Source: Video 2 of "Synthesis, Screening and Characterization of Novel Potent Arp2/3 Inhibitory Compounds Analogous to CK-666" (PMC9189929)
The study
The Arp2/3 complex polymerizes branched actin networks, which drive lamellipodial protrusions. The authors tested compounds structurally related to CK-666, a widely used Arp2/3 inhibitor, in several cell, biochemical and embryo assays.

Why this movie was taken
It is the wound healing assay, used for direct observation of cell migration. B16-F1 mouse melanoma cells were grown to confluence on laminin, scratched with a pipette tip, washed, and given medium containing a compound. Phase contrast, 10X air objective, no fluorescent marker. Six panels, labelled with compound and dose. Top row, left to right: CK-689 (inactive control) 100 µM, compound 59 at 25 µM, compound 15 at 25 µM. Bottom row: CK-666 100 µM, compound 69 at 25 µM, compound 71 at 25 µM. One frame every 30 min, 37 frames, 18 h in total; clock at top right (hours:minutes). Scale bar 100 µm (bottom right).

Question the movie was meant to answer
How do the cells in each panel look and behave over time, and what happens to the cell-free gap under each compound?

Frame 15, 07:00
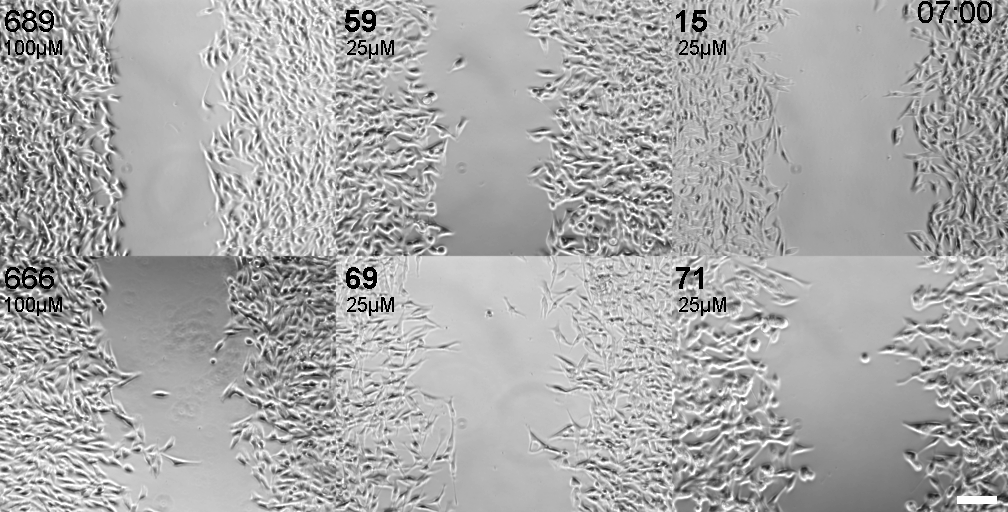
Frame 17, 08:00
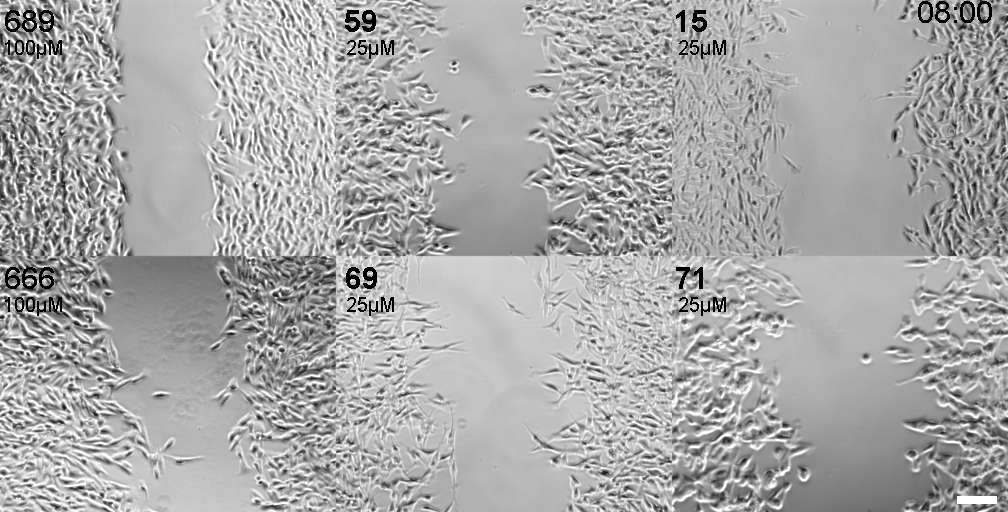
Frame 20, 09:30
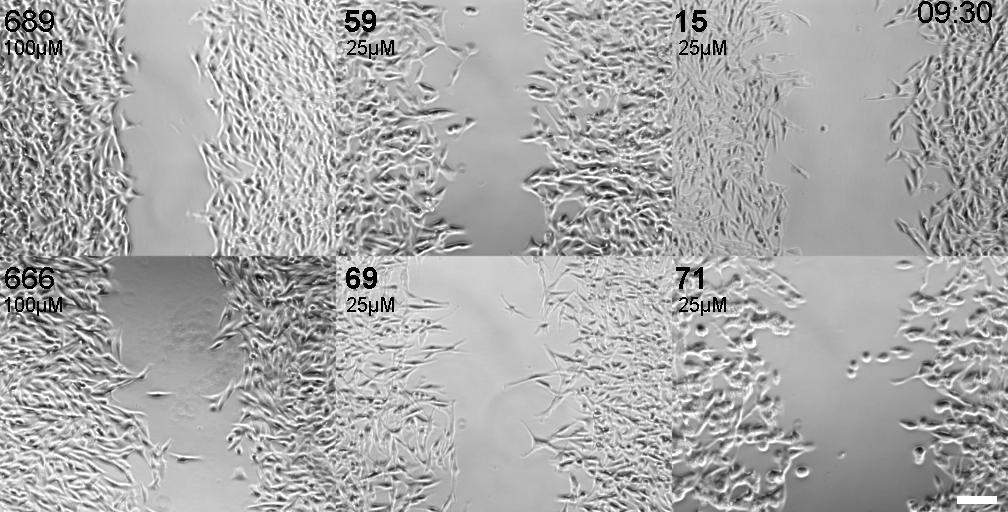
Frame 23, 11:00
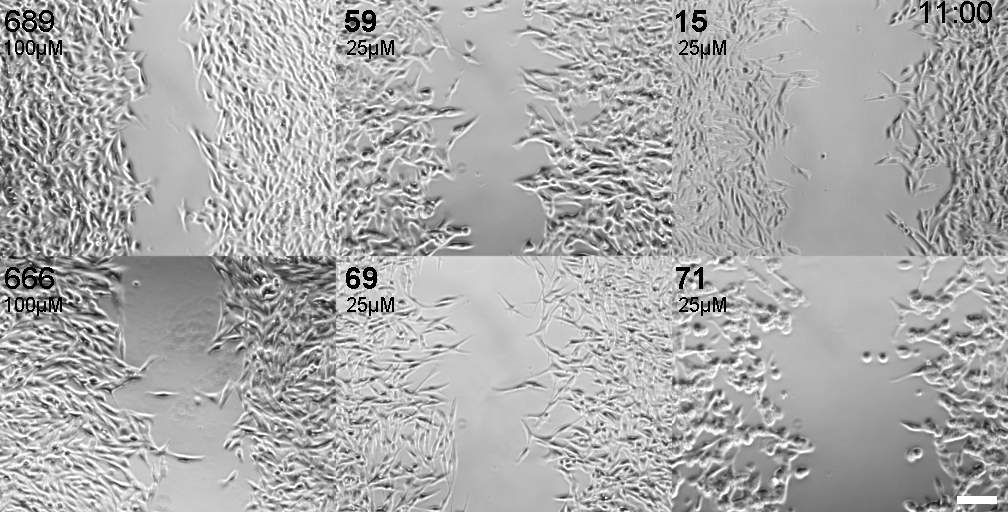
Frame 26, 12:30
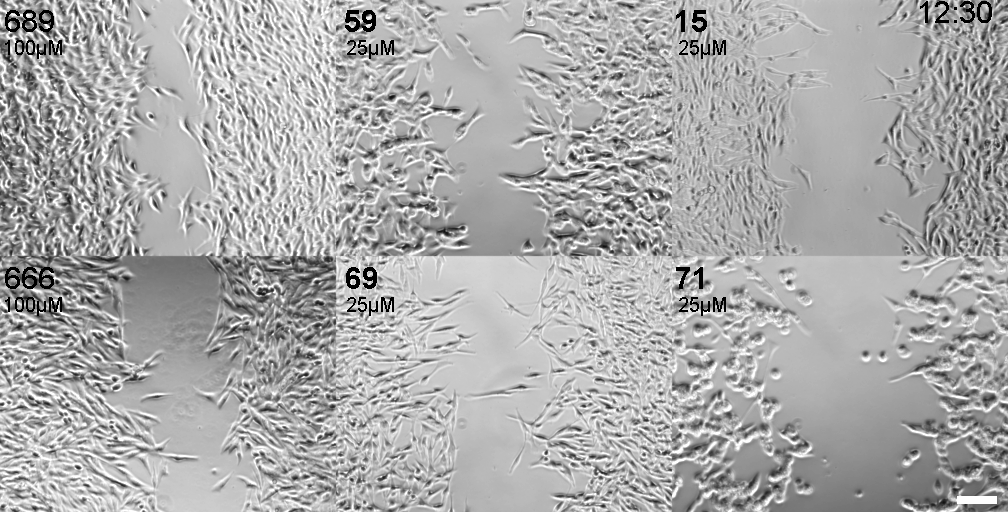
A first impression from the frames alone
Cell orientation and closure are uncoupled: CK-666 cells point at the gap but do not close it, while control cells lie along the gap and do. Seen: from about 07:00, and most clearly from 10:00, cells behind one CK-666 margin lie across the wound axis, pointing toward bare laminin, with a diagonal stream lower down. Only the outermost cells follow the smooth edge. In CK-689 most cells stay parallel to the wound even as the gap seals. This refines the earlier note that CK-666 cells mostly lie along the wound. Inference: the upper CK-666 defect may lie in the edge row's ability to protrude or in turning elongation into displacement, rather than in sensing the free space. Initial alignment, local density and the opposite CK-666 sheet, which looks less ordered, are confounders.

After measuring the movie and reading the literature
Cell direction beside the wound varies by field
In one movie drug-treated melanoma cells on one side of a wound point at the gap while control cells do not, but in the companion movie control cells point at the gap and close it, so two fields per treatment give no support for a separation of cell direction from closure by the drug.

The claim needs many fields, frames from before the scratch and Arp2/3-deficient cells. None is available. The one repeat that could be run, the companion movie, came out against it.

The picture in Video 2 is partly as described. Cells behind the left CK-666 margin point at the gap, and the opposite sheet is less ordered. Control cells look aligned along the wound, but shading enlarges this: the control is lit with a strong horizontal component, CK-666 mainly vertically, and horizontal shading alone makes random synthetic cells appear to lie along the wound. After division by each sheet's own first frame, the control is only weakly along and CK-666 left clearly across. That correction also removes genuine early alignment, so it may understate the control's.

In Video 1 both control sheets lie across the gap, and it closes fully. Overall 2 of 4 control and 2 of 4 CK-666 sheets lie across at frames 21 and 37. Against my reading, the other two control sheets lie along and no CK-666 sheet does. A small drug effect is therefore not excluded.

The statement that these CK-666 cells do not close the gap is too strong. The ordered left sheet advanced 95, 116 and 85 um in its upper, middle and lower thirds over ten hours; control sheets advanced 68-122 um. The upper lag lies mostly with the less ordered right sheet (42 um). Within each panel, alignment did not predict margin speed. Pooling all 130 bands did give a weak negative relation (rho -0.23, p=0.009), but this mixes four fields and bands that are not independent.

Closure is slower with CK-666 in 2 of 2 within-movie pairs: 76% and 60% of gap area against 100%. Across movies the difference is not clean, since Video 1 control margins moved no faster than Video 2 CK-666 margins, and one control sheet had slow internal flow. The paper's nine fields per condition support slower closure much better.

Seen: sheet alignment varies between fields and shading differs between panels. Inferred: the alignment contrast is mainly field variation, possibly set before or by the scratch. Untested: what sets the alignment, and why CK-666 slows the cells. The nearest paper opened attributes slow closure after Arp3 loss to poor directional persistence in fibroblasts. Nothing new about uncoupling is established here.

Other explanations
1) CK-666 spares orientation but blocks displacement (reader), about 5%. For: ordered CK-666 left sheet in Video 2, slower closure in 2 of 2 pairs, pooled rho -0.23. Against: that sheet advanced as far as control sheets; 2 of 2 Video 1 control sheets are across and close; CK-666 cells move along their apparent axis (index 0.57, 0.48), but so do Video 1 controls (0.55), so this index does not separate treatments.
2) Pure optical artefact, about 6%. For: relief and rho 0.97. Against: long cells and streams are visible, and corrected S is non-zero in several sheets. Relief axis against S at frame 15 was only 0.52, p=0.08.
3) Alignment set before or by the scratch: allowed within the best explanation. Elongated cells are visible at frame 1; no pre-scratch frame exists.
4) Density or another field difference as the main cause, about 4%. A rough, unvalidated frame-1 count gives 1431 and 1522 per mm2 (CK-689, CK-666, Video 2) and 1296 and 1270 (Video 1), so no large starting difference; later density was not measured.

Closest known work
PMC7882613 is nearest (opened by passages): Arp3-depleted fibroblasts close wounds poorly, with near-normal random speed and lost directional persistence. Same: slowed closure without Arp2/3. Differs: genetic depletion, fibroblasts, no sheet alignment in the passages read.
PMC4072770 (opened by passages): MCF10A with CK-869 or Arp3 knockdown; edges protrude but nascent adhesions and persistence fail. Differs: single cells.
PMC7407199 (abstract only): cells without lamellipodia after NCKAP1 loss can elongate; a lead.
Searches on wound-edge alignment showed no matching title or abstract. What is left as new: nothing established; the proposed uncoupling failed its one available repeat.

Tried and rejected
Raw structure tensor as a between-panel measure: biased by shading. Long-object scoring: strong alignment in every panel at frame 1, and the visibly along-wound upper part of Video 1 CK-666 left did not prevent a sheet score of +0.23 at frame 37. The corrected spectrum scored that region -0.11 and the visibly across upper right +0.41. Low-threshold gap mask picked up background and was replaced. Drift check in the gap centre: shifts at most 1.4 px over 10 intervals in 3 of 4 panels; it failed in Video 1 CK-689 (spurious 79 px), so PIV drift there is unchecked. My first draft said that both Video 2 CK-666 sheets were ordered and that most of the left sheet's rise was over by frame 9; checks do not support this and it is withdrawn.

